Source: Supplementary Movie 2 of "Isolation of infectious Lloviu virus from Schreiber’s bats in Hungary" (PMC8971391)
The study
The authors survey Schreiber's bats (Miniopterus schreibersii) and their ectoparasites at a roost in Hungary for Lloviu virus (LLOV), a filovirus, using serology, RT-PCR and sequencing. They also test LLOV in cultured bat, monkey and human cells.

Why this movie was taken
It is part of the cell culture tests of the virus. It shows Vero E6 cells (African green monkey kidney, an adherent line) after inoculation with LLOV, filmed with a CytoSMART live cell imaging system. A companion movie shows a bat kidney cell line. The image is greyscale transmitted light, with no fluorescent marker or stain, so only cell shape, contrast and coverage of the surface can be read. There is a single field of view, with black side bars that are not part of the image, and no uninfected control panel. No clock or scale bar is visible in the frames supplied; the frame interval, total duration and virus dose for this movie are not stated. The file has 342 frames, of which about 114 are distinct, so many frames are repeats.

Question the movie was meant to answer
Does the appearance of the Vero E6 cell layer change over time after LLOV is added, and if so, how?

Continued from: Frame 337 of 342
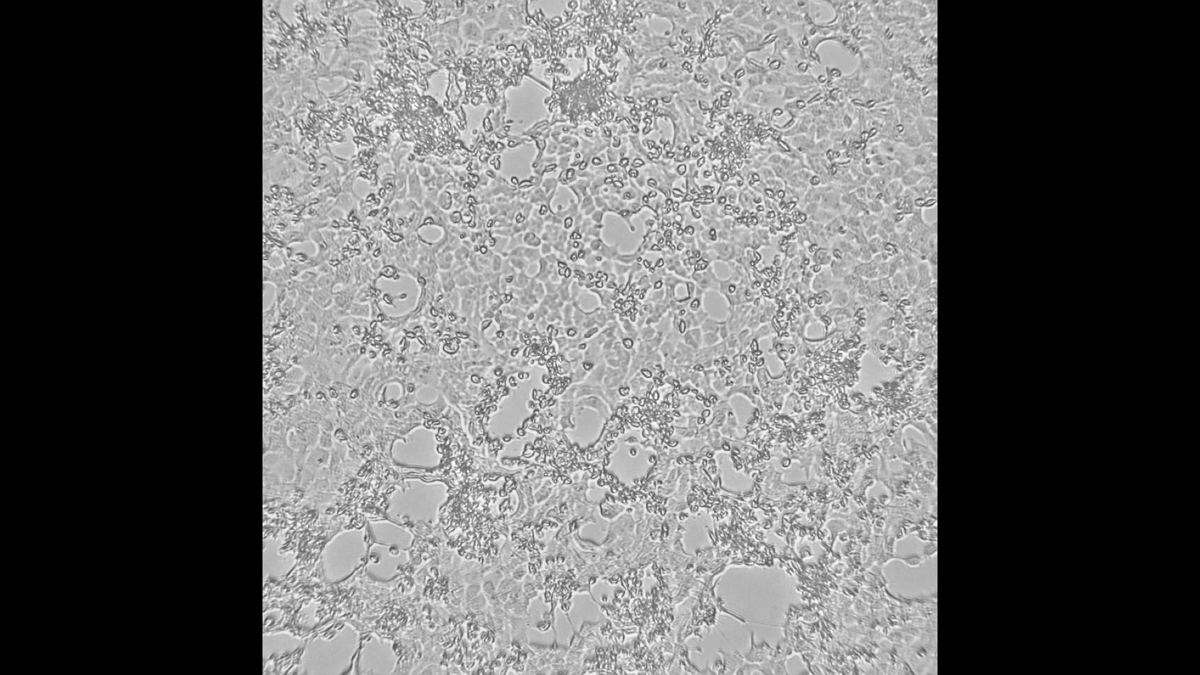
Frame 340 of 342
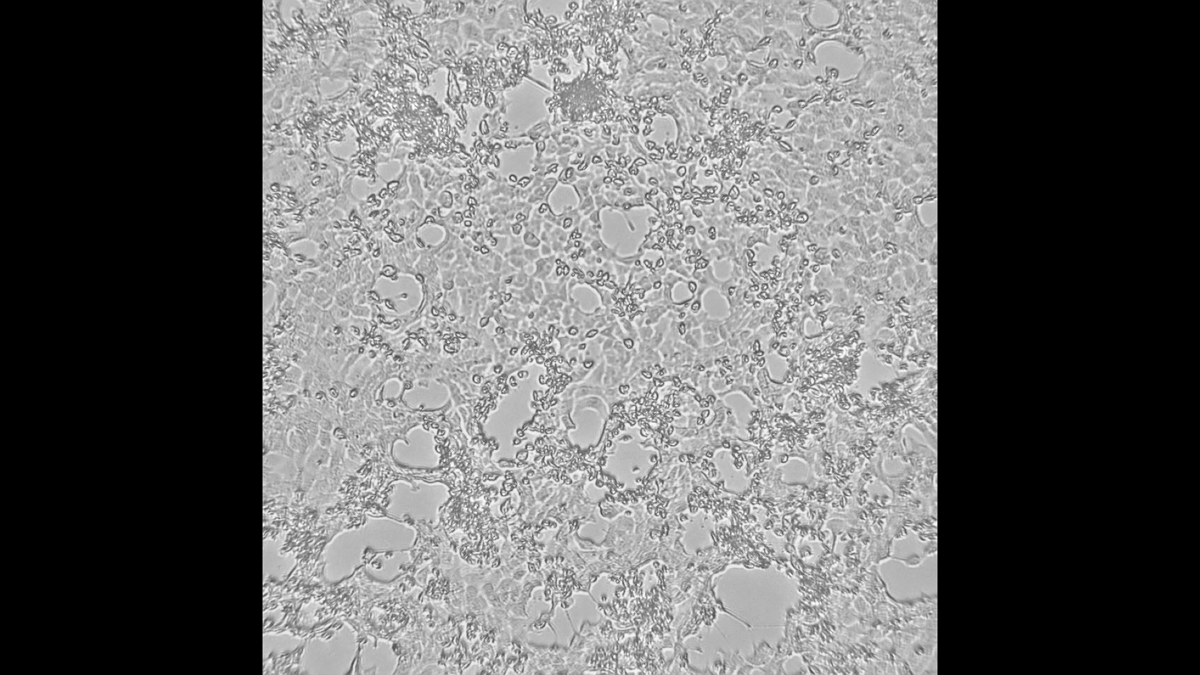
The Vero E6 sheet is now losing the strips of cells that separated its holes, so openings enlarge by joining as well as by retraction. In a single recording step, the thin tether between two lower-left holes gives way, leaving one bean-shaped space with a smooth rim, while the tether beside it still holds. The ringed gap lengthens downward into a small neighbouring space as the rounded cells between them part. Once a bridge fails, tension probably pulls its remnants into the rim.

Flat areas are also failing: a faint patch in the left part of the sheet becomes a clear oval, separated from an older hole by a thin partition, and several cobblestone openings widen. The lowest gap barely changes, and one hole on the right narrows, so some cells may still shift into open space.

Loss of both junctions and substrate grip fits late LLOV damage, but this cannot exclude ageing or overcrowding. Much of the layer remains attached, so destruction is incomplete.

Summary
Vero E6 cells form a sheet by gripping the plastic and one another, so it stays whole only while adhesion withstands the cells' contractile pull. No real clock is available, so times are frame numbers. At frame 1 the sheet was a confluent cobblestone with a couple of small gaps. Scattered gaps opened by frame 49 and grew by 91, when clusters of rounded cells also appeared. From 91 to about 271 the sheet took two courses: rounded cells gathered into heaps at staggered sites and linked up, while flat cells between them closed most of the early gaps; the lowest gap was the exception and grew. From about 283 to 310 thin sheet beside contracting heaps tore open and resealing fell behind. Holes then opened within the cobblestone, multiplied step by step to 337 and were joining at 340, leaving a perforated network of flat and rounded cells. Bare plastic rises from about 1% of the field at 295 to only about a tenth at 340. LLOV probably weakened adhesion as it spread, but neither virus nor adhesion was measured.

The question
Yes, the layer changes strongly. It goes from a nearly continuous sheet (frame 1) to local heaps of rounded cells with several gaps (145), linked heaps in a largely intact layer (274), openings beside heaps (295) and widespread holes with many rounded cells (340). Border sharpness is unreliable because focus shifts, but the heaps and holes do not depend on it. The movie therefore answers clearly whether and how appearance changes. It answers only partly whether LLOV causes this: spreading, multifocal rounding and detachment fit a cytopathic effect, which is how the authors label the movie. The infected bat kidney cells in the companion movie also round up and bare much of the plastic, and others report that Vero E6 cells can stay unpassaged for up to two weeks without a cytopathic effect (PMC8849519), which weakens ageing as an explanation. But neither movie has an uninfected control or viral marker, so ageing and overcrowding are not excluded. Loss of coverage is far from complete at the end.

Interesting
1. Most early gaps closed while heaps grew (frames 91–271), but later holes mostly persisted. Surviving cells may lose the ability to repair the sheet. The switch is fairly certain, although the lowest gap grew even in the early phase; its cause is not. Scratching infected and mock layers at several times, with viral staining, would test this.

2. Rounded cells stayed in anchored heaps joined by strings instead of floating away, and one link began as a bare strand that round cells lined later. Infection could pass along neighbours, or contracting heaps could drag cells in. I am confident of the pattern but unsure of the mechanism. Tracking cells with a nuclear label and viral staining, with and without a myosin inhibitor, would separate these.

3. Some late holes (around frames 331–337) opened in flat cobblestone with few rounded cells at their rims. Adhesion may fail before rounding, perhaps through glycoprotein masking integrins, as reported for Ebola virus (PMC2936550). This is speculative, since cells could have detached between frames. Surface integrin staining, viability dyes and expression of LLOV glycoprotein alone would test it.

